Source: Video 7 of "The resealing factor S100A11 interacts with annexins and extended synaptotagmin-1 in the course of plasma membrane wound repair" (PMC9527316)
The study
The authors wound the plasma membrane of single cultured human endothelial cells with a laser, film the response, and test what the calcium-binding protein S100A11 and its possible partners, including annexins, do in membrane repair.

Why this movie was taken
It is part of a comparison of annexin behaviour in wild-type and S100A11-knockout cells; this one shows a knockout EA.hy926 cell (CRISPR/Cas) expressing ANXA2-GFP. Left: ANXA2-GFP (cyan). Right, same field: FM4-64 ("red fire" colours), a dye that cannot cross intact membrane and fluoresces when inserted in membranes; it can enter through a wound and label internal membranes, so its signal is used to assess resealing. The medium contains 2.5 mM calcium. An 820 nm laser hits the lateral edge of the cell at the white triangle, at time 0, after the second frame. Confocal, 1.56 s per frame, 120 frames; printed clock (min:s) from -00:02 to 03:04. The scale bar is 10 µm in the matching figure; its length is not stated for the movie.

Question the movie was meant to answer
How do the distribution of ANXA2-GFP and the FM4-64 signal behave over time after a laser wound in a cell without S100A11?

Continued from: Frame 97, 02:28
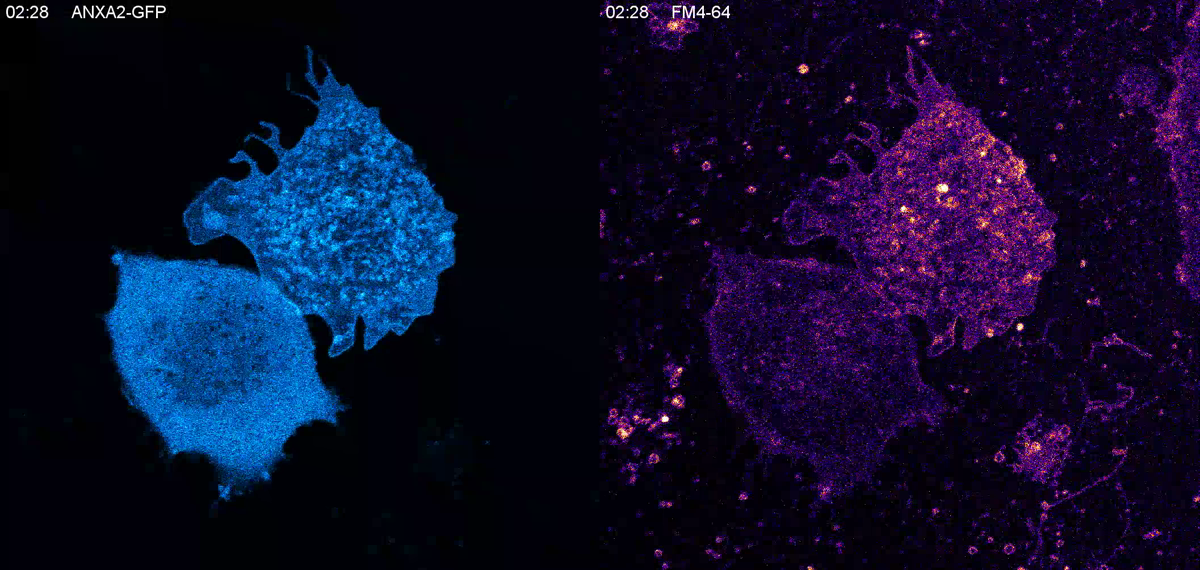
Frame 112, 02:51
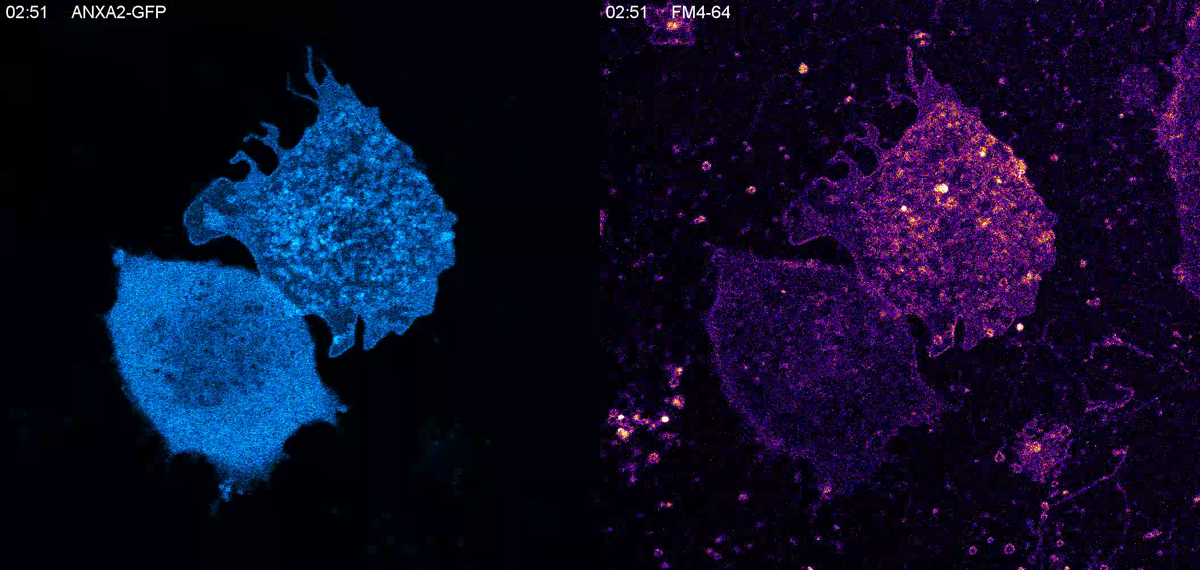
Nearly three minutes after the cut, the wounded cell remains in its sustained state, and most of its ANXA2 has still not returned to the cytosol. The ANXA2 patches and dark gaps persist in almost the same places across the cell body, while the neighbour's even signal and dim nucleus continue to show the resting pattern. Calcium probably remains raised, or ANXA2 is held on clustered membranes even if calcium has fallen. In the far lobe, a compact ANXA2-rich area stays about the same size between clear pockets, with FM4-64-stained membrane inside it, so it is probably a pocket of remaining cytoplasm and organelles.

FM4-64 still creeps upward over the whole cell body, again by a few percent while the neighbour does not gain, so slow dye entry has not ended. Resealing is therefore unlikely to be complete. With ANXA2 still sparse at the cut edge, this knockout cell shows that ANXA2 can bind membranes widely without S100A11 yet fail to concentrate durably at the wound; without a wild-type cell here, the cause cannot be assigned.

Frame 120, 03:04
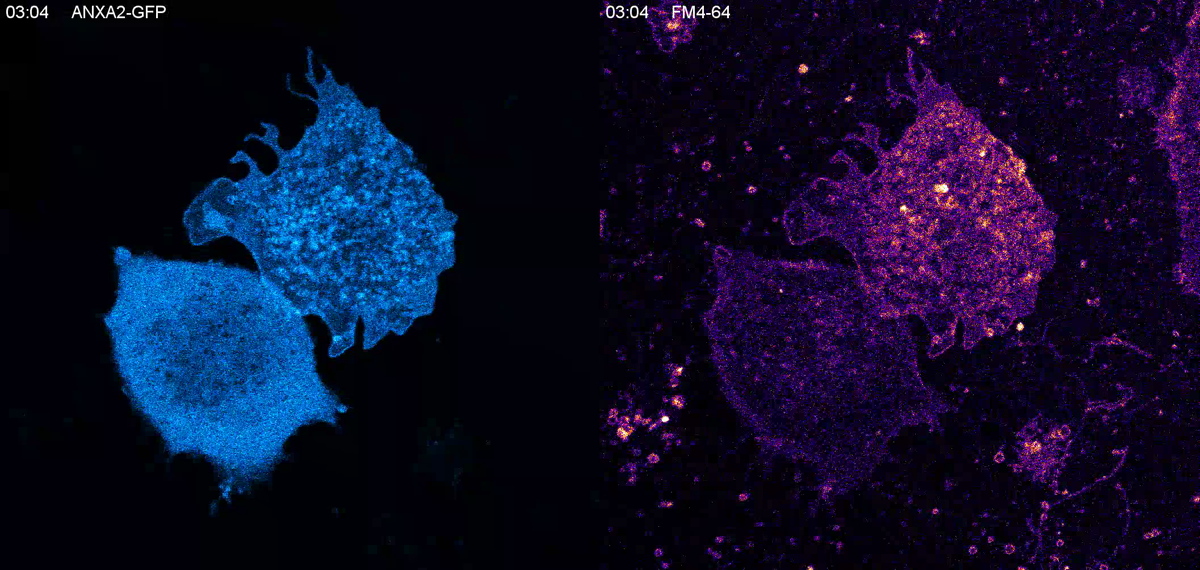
The wounded cell ends the movie without recovering its resting state: ANXA2 still sits in patches across the cell body, and FM4-64 is still edging upward, brightest in the same puncta and along the cut edge. The ANXA2-rich area in the far lobe, which FM4-64 also marks, shows no lasting change in size or contrast, and the outline stays put.

Over three minutes, this S100A11-knockout cell recruited ANXA2 within about a second, first near the wound and then cell-wide, but never built a lasting cap; the wound zone ended slightly poorer in ANXA2 than the rest of the cell, although dye-rich membrane had piled up there. FM4-64 rose fastest over roughly the first half minute after dye became visible in the cell body, paused between about 01:18 and 01:41, then climbed slowly to the end while the neighbour faded. Incomplete resealing with a small persistent leak explains this better than closure. Showing that S100A11 loss is responsible needs comparison with wild-type and rescued cells.

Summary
An intact plasma membrane keeps cytosolic calcium low, leaving ANXA2 largely soluble, as in both cells before injury (-00:02). A wound admits calcium, which makes ANXA2 bind acidic phospholipids; elsewhere, annexins gathered this way help close the hole. In this S100A11-knockout cell, the struck corner of the edge was lost by 00:01 and ANXA2 clustered behind it, then spread onto membranes cell-wide by 00:10, probably following calcium. Binding also lit up fine processes on the opposite margin, which FM4-64 had outlined before the cut; that margin did not retract. FM4-64 entered at the cut edge from 00:01, rose fastest between about 00:10 and 00:45, paused between about 01:18 and 01:41, then climbed slowly to 03:04. Meanwhile ANXA2 sharpened into patches separated by dark gaps, which largely coincide with the dye-stained mesh, and never regained its smooth cytosolic pattern. Calcium probably stayed raised, or ANXA2 was trapped on clustered membranes. The neighbour kept its resting ANXA2 pattern while its FM4-64 faded slightly. The wounded cell kept its gross structure, without visible recovery.

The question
The movie answers the question clearly for distribution and fairly well for resealing. ANXA2 leaves the cytosol at once, is briefly enriched beside the wound (00:01 to 00:10), then occupies patches throughout the cell to 03:04, with less at the wound than elsewhere and no lasting cap. FM4-64 starts at the injured margin (00:01), spreads deep into the cell (00:54) and is still rising at 03:04, with an interior signal roughly half again above its early low. That makes complete resealing within three minutes unlikely, though slow movement of stained membrane into the focal plane could add to the rise. In the study's companion movies, a wild-type cell (Video 3) and knockout cells given S100A11 (Video 5) or ANXA1 (Video 6) show little or no such interior gain, and both of those tagged proteins gather briefly and compactly at the wound. Another knockout cell (Video 1) fills even more strongly. This supports poor resealing in the knockout that ANXA2-GFP did not rescue, but these are single cells, and no wild-type cell with ANXA2-GFP was compared here.

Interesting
First, dye-rich membrane piles up on the cut edge by about 00:31 and stays, yet ANXA2 is sparse there. Membrane may reach the wound without S100A11 but fail to hold ANXA2, or calcium may be so widespread that other membranes capture the ANXA2 first. The mismatch is clear, the explanation open. Restoring S100A11 in cells expressing tagged ANXA2, with a calcium indicator, would help.

Second, some FM4-64 puncta deep inside become larger and brighter, mostly between 00:31 and 01:41, while ANXA2 patches gain contrast. Calcium may be driving endosomes or other vesicles to cluster or fuse, although dye accumulation or swelling could look similar. I am fairly sure of the change, unsure of the mechanism. Organelle markers, electron microscopy and calcium-binding ANXA2 mutants would help.

Third, the touching neighbour shows no visible ANXA2 shift. The contact may pass little calcium signal, or the rise may be too small for ANXA2 to detect. The absence is clear, the explanation open. A sensitive calcium indicator in both cells, with and without gap-junction blockers, would distinguish these.

